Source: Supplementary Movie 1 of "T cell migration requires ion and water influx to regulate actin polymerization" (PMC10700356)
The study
The authors work with naive mouse CD4+ T cells exposed to the chemokine CCL21 and test what the kinase WNK1, which regulates ion transport, and its downstream pathway do in these cells.

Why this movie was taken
It compares two genotypes in the basic under-agarose assay. Left panel: Wnk1+/- RCE cells, which still express WNK1 (control). Right panel: Wnk1-/- RCE cells, in which WNK1 was removed by tamoxifen-induced Cre before the T cells were isolated. Cells lie under an agarose gel containing CCL21, on a dish coated with the integrin ligand ICAM-1. Purple/magenta is CellTrace Violet, a dye labelling all the T cells; yellow is propidium iodide, marking dead cells, which are to be excluded. Widefield microscopy, 20x objective, one frame every 15 s for about 10 min (40 frames; printed clock in min:s, 00:00 to 09:45). Scale bar 200 µm.

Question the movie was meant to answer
How do the movement and shape of live T cells compare between the two genotypes?

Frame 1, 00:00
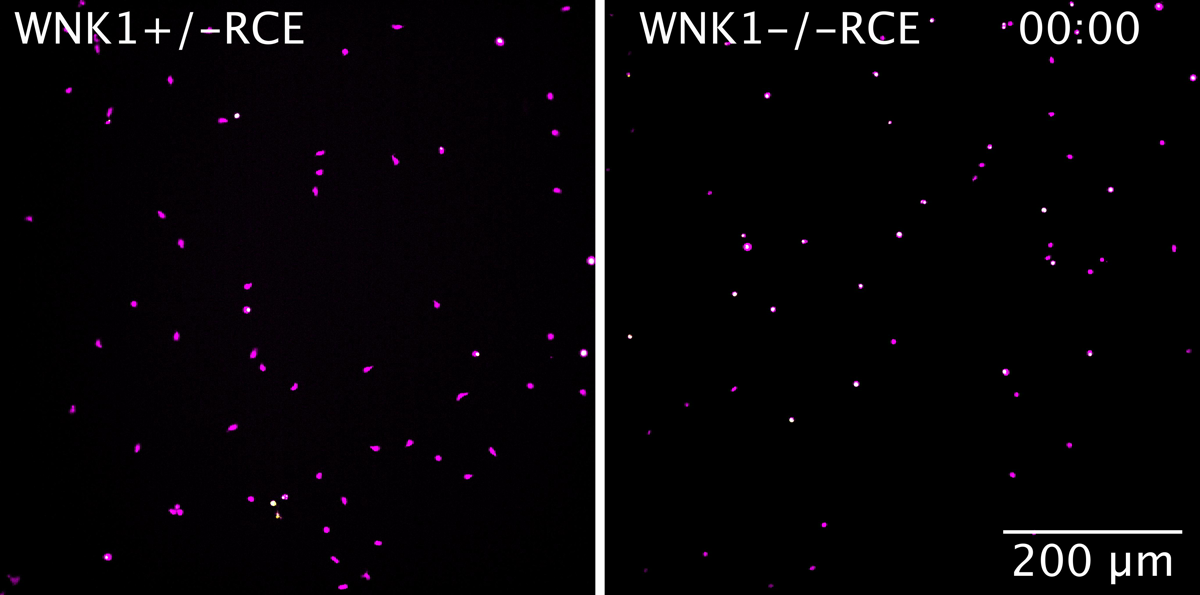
Naive CD4+ T cells squeezed between agarose and an ICAM-1-coated dish are being asked to crawl in response to CCL21, which they sense through CCR7. In T cells generally, CCR7 signalling activates the integrin LFA-1 to grip ICAM-1 and drives actin growth at a leading edge, while myosin contracts the rear into a uropod; confinement helps turn this into fast amoeboid crawling. WNK1 acts through OXSR1 and STK39 to regulate Na+, K+ and Cl- cotransport, so removing it tests whether ion movement, perhaps with the water that follows, is needed for this motility. Earlier work found that CCR7 activates WNK1, which restrains LFA-1 adhesion and promotes migration [PMC7591260].

The control cells have already polarised: about half of the live ones are clearly elongated, many with a broad body and a narrow end that is probably the uropod, and they point in varied directions. Only about a quarter of live WNK1-deficient cells look that elongated, as if fewer have formed a front and rear. They also look smaller, but so do the dead cells beside them, so labelling or display may explain part of the size difference. Propidium iodide has entered about half of the WNK1-deficient cells and a sixth of the controls; these dead cells are mostly round and must be excluded, or they would exaggerate any defect. Whether polarity goes with movement remains to be seen.

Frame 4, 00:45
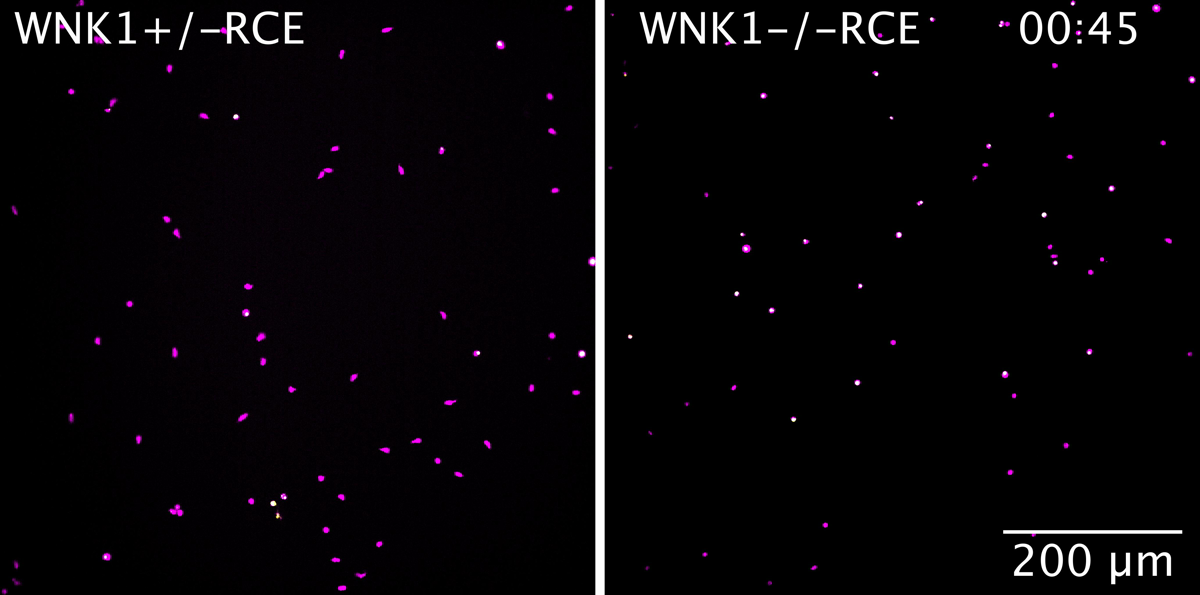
The control cells that have polarised are crawling quickly, so the shape noted at the start is driving movement. About a third of live ones travel 10–22 µm in 45 s, one to two or more body lengths, but about half, including a small cluster, move roughly 5 µm or less, so the population is mixed. Several clearly elongated cells advance broad end first with the narrow end trailing, which supports reading that end as the uropod. They bend and re-elongate as they go, probably through actin growth in front and myosin contraction behind. Neighbours head in different directions, which fits CCL21 stimulating motility without steering it.

Live WNK1-deficient cells mostly stay compact and shift under 4 µm. One clearly elongated cell moves about 11 µm and two others about 7 µm, so polarity and crawling are not abolished. Propidium iodide-positive cells in both panels are nearly fixed or wobble slightly, so the control displacement is not drift; the exception is a small propidium iodide-spotted body carried about 12 µm behind a live control cell, probably stuck to its rear. The mutants still look slower with dead cells excluded. Earlier work, in which WNK1 loss increased LFA-1 adhesion [PMC7591260], argues against a simple failure to adhere, but this movie cannot tell.

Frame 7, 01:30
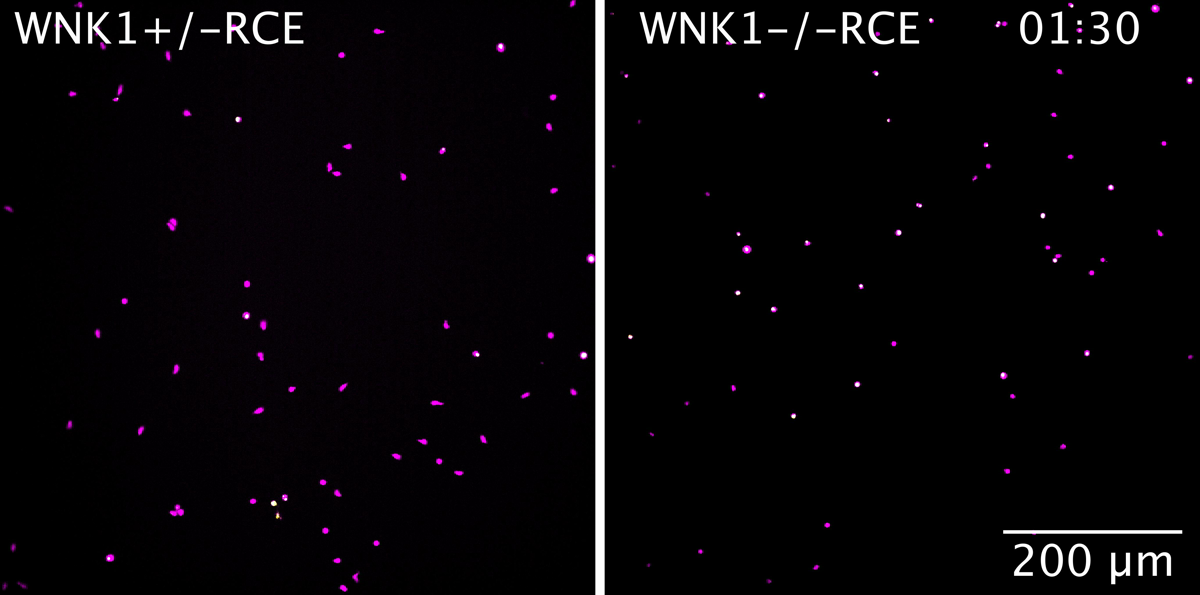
The moving control cells are holding their polarity as they crawl. Several advance in steady steps of about 5 µm every 15 s, covering 15–20 µm over the interval, and one keeps its thin rear end trailing throughout. This suggests front protrusion and rear retraction stay coupled, with LFA-1 probably gripping and releasing ICAM-1 fast enough to avoid stalling. Motility is uneven, however: about a quarter of live cells move less than 3 µm, no more than dead cells do, and one of these has rounded up after starting elongated, so shape and speed seem to change together.

Two control cells crawl into each other and remain in contact, while another touching pair bends and turns around their shared contact. Such meetings probably reflect chance encounters rather than attraction.

Most live WNK1-deficient cells still shift under 4 µm and remain compact, but the same elongated cell as before keeps crawling, covering about 13 µm, and a compact one advances about 9 µm. Motility therefore looks strongly reduced rather than abolished, and a mutant cell can evidently polarise; ion transport or another WNK1-dependent process could be limiting the rest.

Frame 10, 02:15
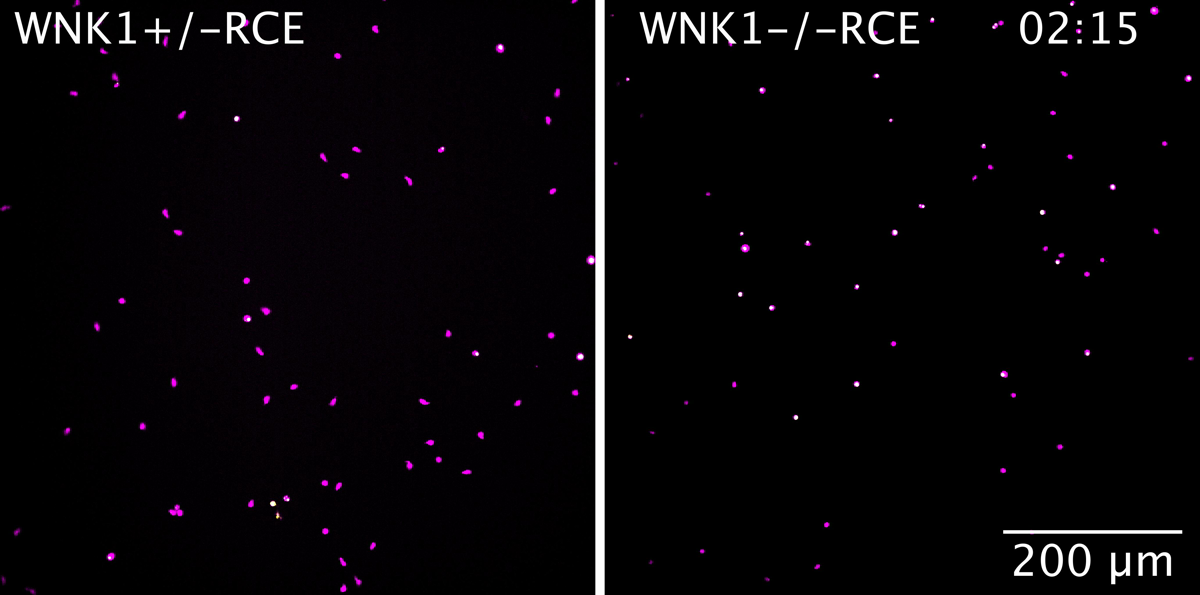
The control cells separate after contact, so meeting another T cell does not trap them. Both touching pairs come apart within about 15–30 s and end roughly 25–30 µm apart, which supports chance encounters with weak or brief adhesion. Each partner keeps an elongated body, so its front–rear axis probably survives contact or is quickly rebuilt. Other control cells move 15–20 µm in 45 s; one advances broad end first with its thin rear trailing, while another swings its long axis and turns, as if actin growth had shifted to a new side of the front. A round live cell and a three-cell cluster barely move, again linking lost polarity to poor motility.

Most live WNK1-deficient cells remain compact and shift less than 4 µm, as propidium iodide-positive neighbours do, so much of this displacement may be passive. The elongated cell that led them drops to about 5 µm although it is still not round, while two others keep creeping about 6 µm along their earlier headings, one of them past a dead cell. The deficit therefore persists with a few slow crawlers, but the movie cannot say whether adhesion, protrusion or contraction is limiting.

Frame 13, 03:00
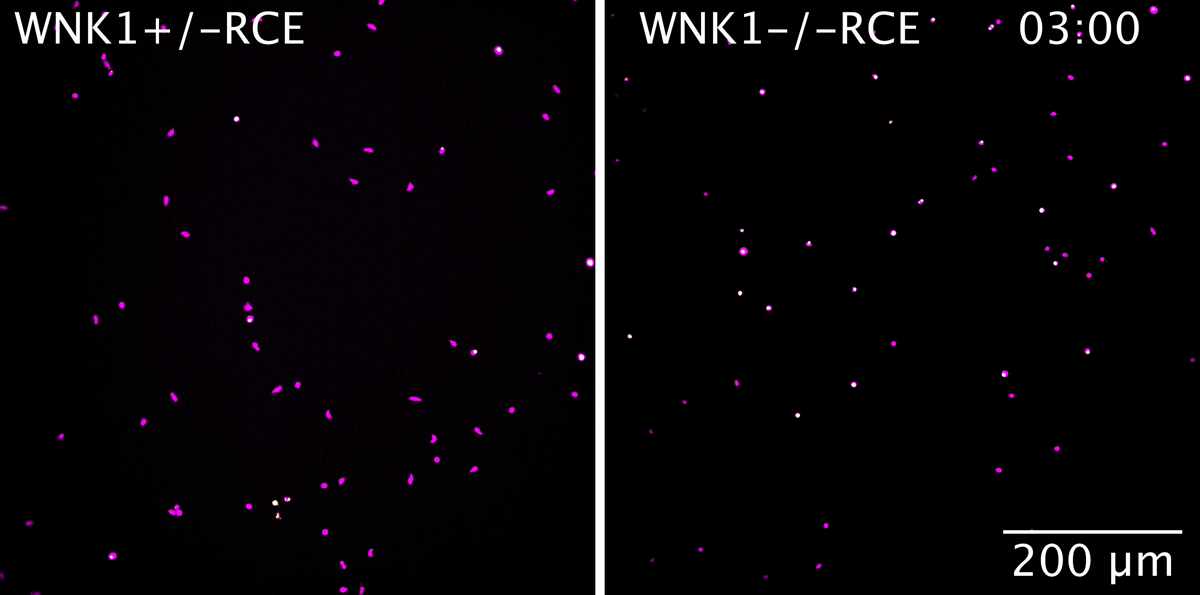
The control cells keep crawling by changing shape and steering rather than holding one fixed outline. One stretches as it approaches a propidium iodide-positive neighbour, advances about 20 µm in all, then becomes compact beside it. This fits front extension followed by rear retraction, although turning or contact with the dead cell could also shorten it. Other live cells cover roughly 15–20 µm, and several swing their long axes, probably as actin growth shifts to another side of the front. Elongation alone does not guarantee speed, however: one strongly elongated cell moves only about 8 µm. This qualifies the earlier link between shape and motility. The round live cell and the three-cell cluster still hardly move.

Most live WNK1-deficient cells remain compact and shift about 5 µm or less. One travels about 8 µm, and it is the same compact cell that has crept along a smooth path since the start, so its displacement is crawling rather than wobble. The elongated mutant cell bends and stretches but moves only about 3 µm. The overall deficit has not visibly recovered by three minutes, which argues against a brief delay in starting to crawl.

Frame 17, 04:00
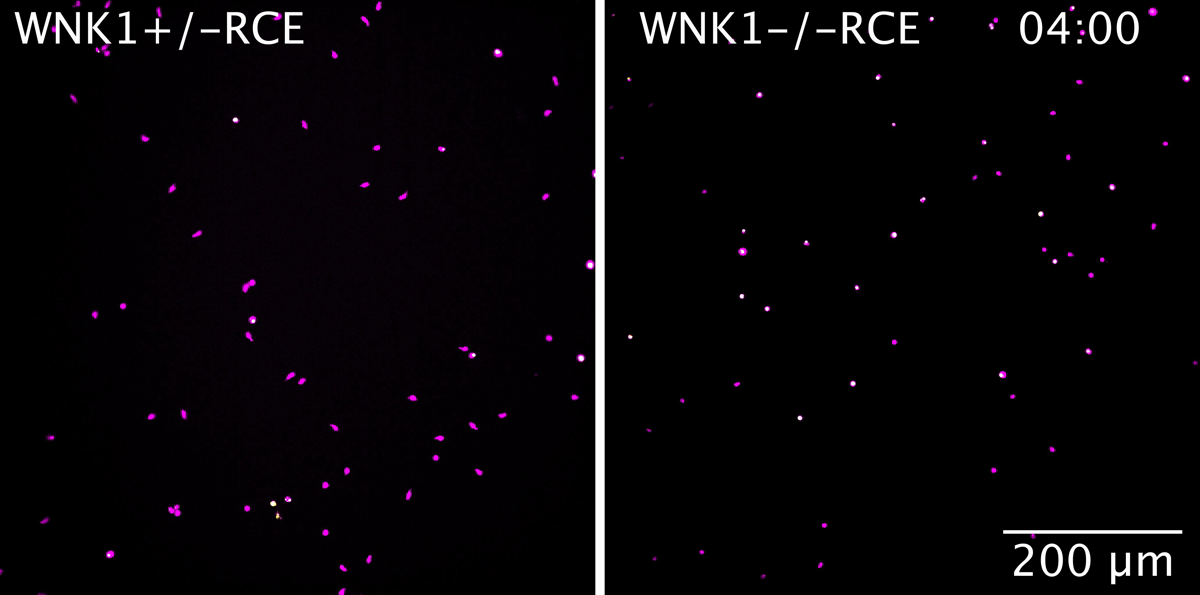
The control cells are still rebuilding their fronts as they go, and one shows how crawling restarts after a pause. The cell that had become compact beside a propidium iodide-positive neighbour pushes a narrow extension away from it, stretches, then broadens at the front with a thin rear trailing. It moves about 20 µm and touches a nearly stationary live cell. Actin growth at a new front probably precedes myosin-driven rear retraction, so stalling is reversible. A second cell crawls broad end first up to the same dead cell. The most active quarter of live cells cover 13–24 µm in this minute and the fastest about 30 µm, while a quarter move less than 4 µm. By contrast, one very elongated cell shortens within 15 s with almost no net movement, so shape change alone does not guarantee travel.

Most live WNK1-deficient cells stay compact and shift about 5 µm or less, overlapping the passive wobble of dead cells. The persistent compact crawler adds about 11 µm on nearly its old course, and a few others creep 6–7 µm, so residual motility continues without recovery.

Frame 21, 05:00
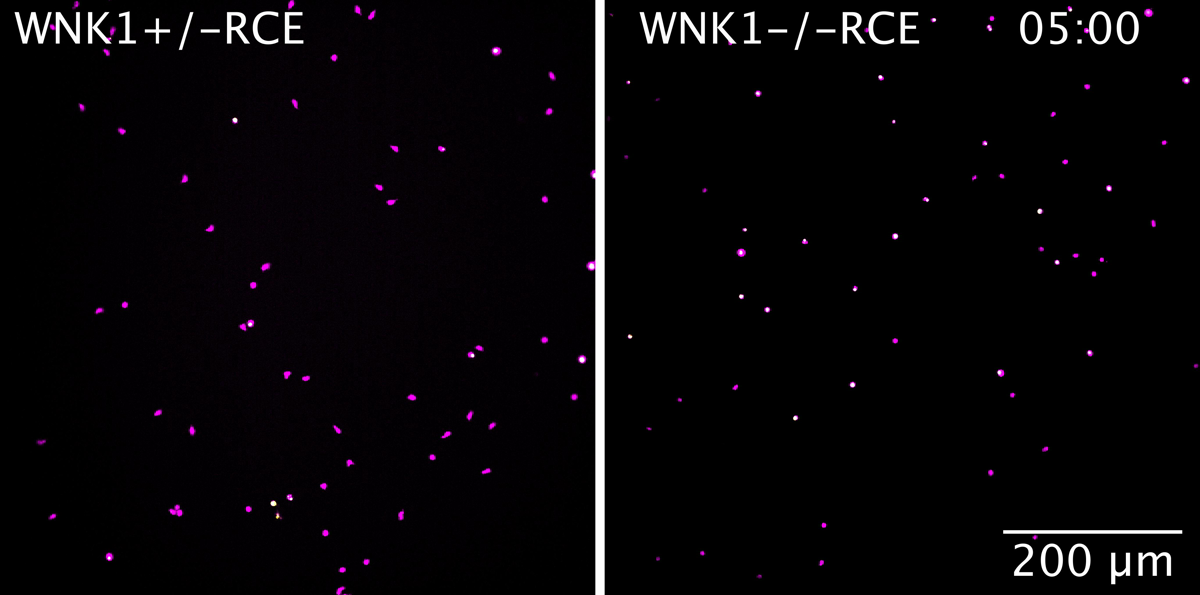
The control cells use contact without getting caught by it. One polarised cell, the one that had just run into a nearly stationary round neighbour, slides around it for about 30 s, leaves broad end first and finishes roughly 25 µm away, having moved about 30 µm. The round cell barely shifts, so the motile partner's own front probably steers around the obstacle while contact stays weak. Another live cell crawls past a propidium iodide-positive cell, whereas a third pulls up beside a different dead cell and shortens, so slowing at obstacles is variable. Other active cells move about 15–28 µm. In a nearby pair, one cell swings its long axis yet moves only about 5 µm, perhaps because its protrusions are not gaining traction on ICAM-1.

Most WNK1-deficient live cells remain compact and near their previous positions. The steady crawler advances about 10 µm in small steps on its established heading, and another moves about 7 µm. Such persistence, which no dead cell shows, indicates slow crawling rather than wobble, so in these cells the machinery is probably impaired, not absent.

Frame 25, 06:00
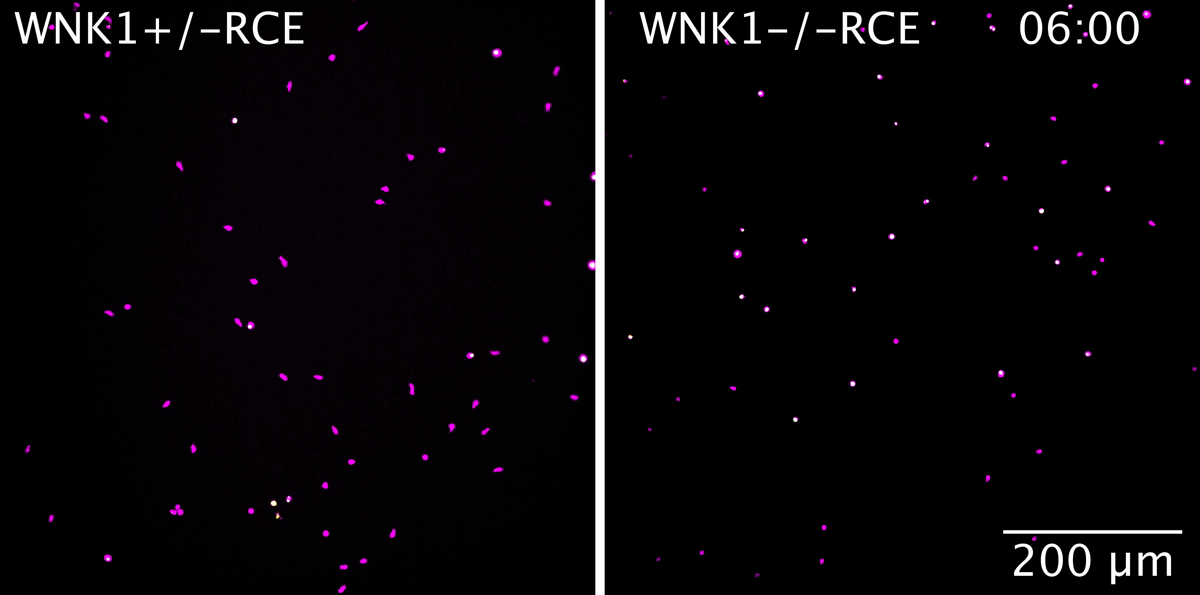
The control cells are showing how they steer. One cell starts toward one heading, grows a forked, then triangular outline, bends, and re-elongates along a new axis, curving through about 20 µm. Competing actin protrusions probably form at its front, with one winning as the other is withdrawn. A second cell also becomes branched but shifts only about 4 µm over the minute, so its protrusions may be pulling against each other or gripping ICAM-1 poorly. Two neighbours slide past each other in opposite directions, further evidence for CCL21 acting without a shared directional cue here. Near dead cells, one live cell pulls away by about 18 µm, while another elongates and creeps off only about 8 µm. Other active cells cover 15–25 µm.

Most live WNK1-deficient cells remain compact and move 5–7 µm or less, while the steady crawler adds about 9 µm along its course. The elongated mutant cell, which crawled fastest of all the mutants in the first 90 s, now swings its long axis while moving only about 2 µm. It has therefore kept an elongated, active shape but lost effective travel; the small size of the other mutants could hide fine protrusions.

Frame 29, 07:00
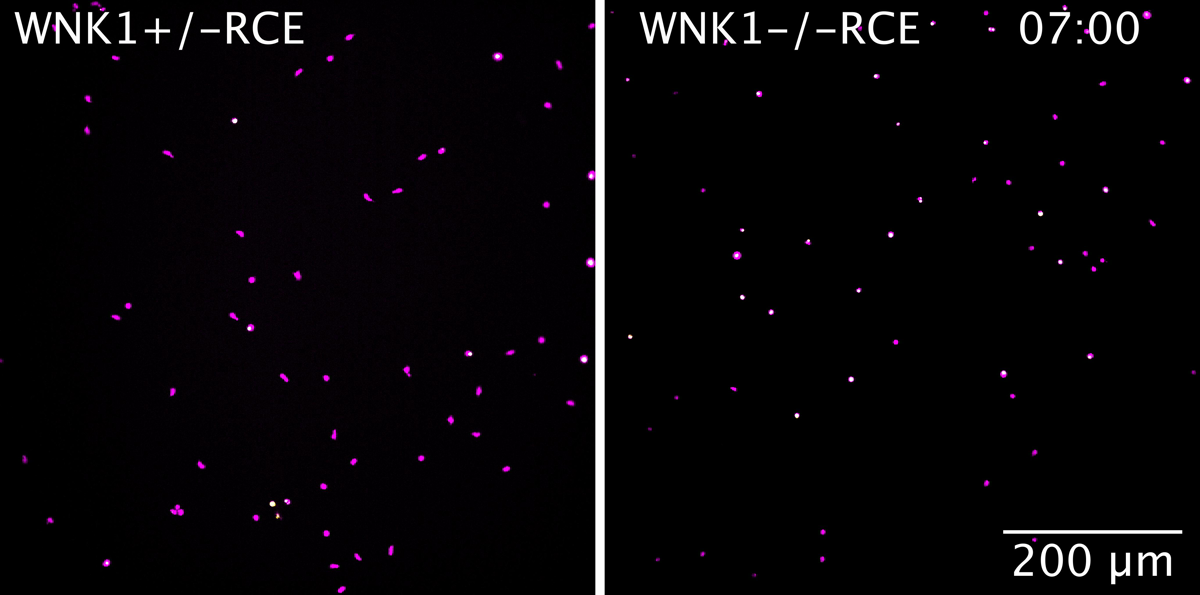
The control cells show front advance and rear retraction as partly separable steps. One crawls about 20 µm, draws out a thin trailing end, then pulls most of it in over the last 15 s and becomes compact. The front probably keeps advancing by actin growth until myosin contraction and LFA-1 release free the rear. The cell that turned with a forked outline alternates between blocky and tapered shapes yet still covers about 22 µm, so remodelling need not stop travel. Conversely, one elongated cell goes almost nowhere, while another slows as it rounds up.

Two neighbours meet, then part within about 30 s, heading in opposite directions roughly perpendicular to their approach. Contact probably redirected their fronts, though a chance turn is possible.

Most live WNK1-deficient cells stay compact and shift about 6 µm or less, matching some propidium iodide-positive cells. The steady crawler again covers about 9 µm, and three others creep about 6 µm, each on the heading it has held for minutes. One minute alone would hardly separate these from dead cells; their persistence does. Crawling stays slow and, at seven minutes, has not recovered.

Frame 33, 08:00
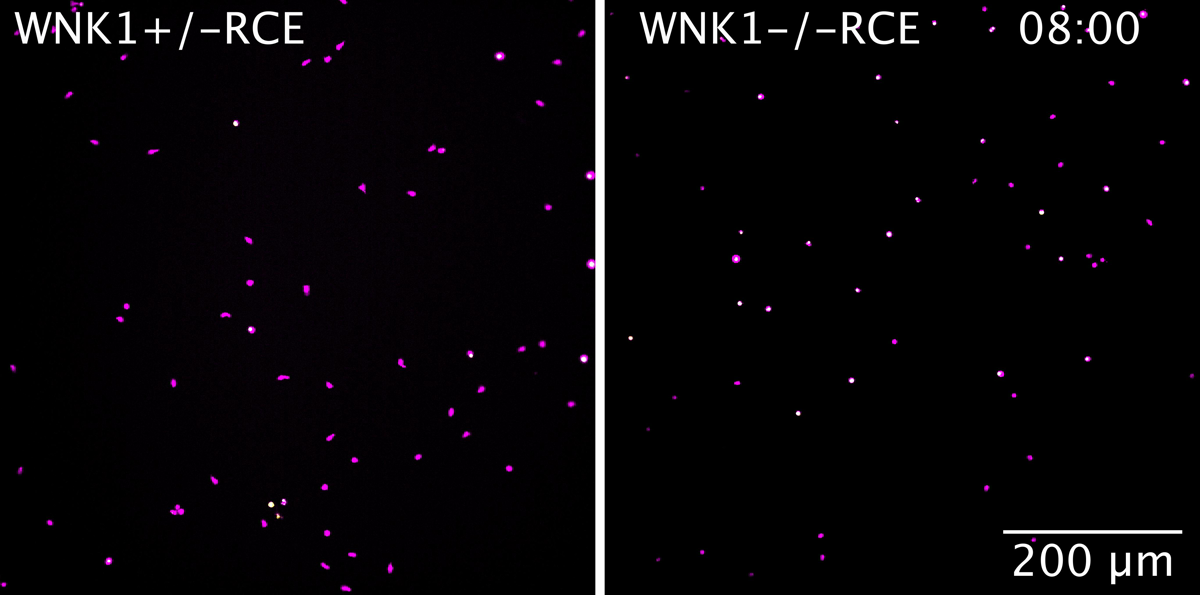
The control cells keep crawling, and exceptions show that changing shape does not by itself produce travel. One long cell bends and swings its axis yet ends almost where it began, so it is probably protruding without gripping ICAM-1 productively or letting go at the rear. A second, blocky then triangular, re-elongates and still covers about 18 µm; its narrow end now points roughly forward, so a narrow end need not be a uropod and may be a new protrusion. Two others advance 11–12 µm with thin rears trailing for part of the minute, consistent with repeated rear stretching and myosin-driven retraction. Many active cells cover 10–18 µm and the fastest about 22–24 µm. The round live cell and three-cell cluster stay put.

Live WNK1-deficient cells remain mostly compact and shift under 6 µm. A propidium iodide-positive cell shifts about 8 µm, so a single minute cannot prove crawling at this scale. The steady crawler nevertheless adds about 10 µm on a nearly straight course, which wobble would not produce. Another slow crawler, at about 5 µm per minute, closes on two compact live neighbours that have drawn together.

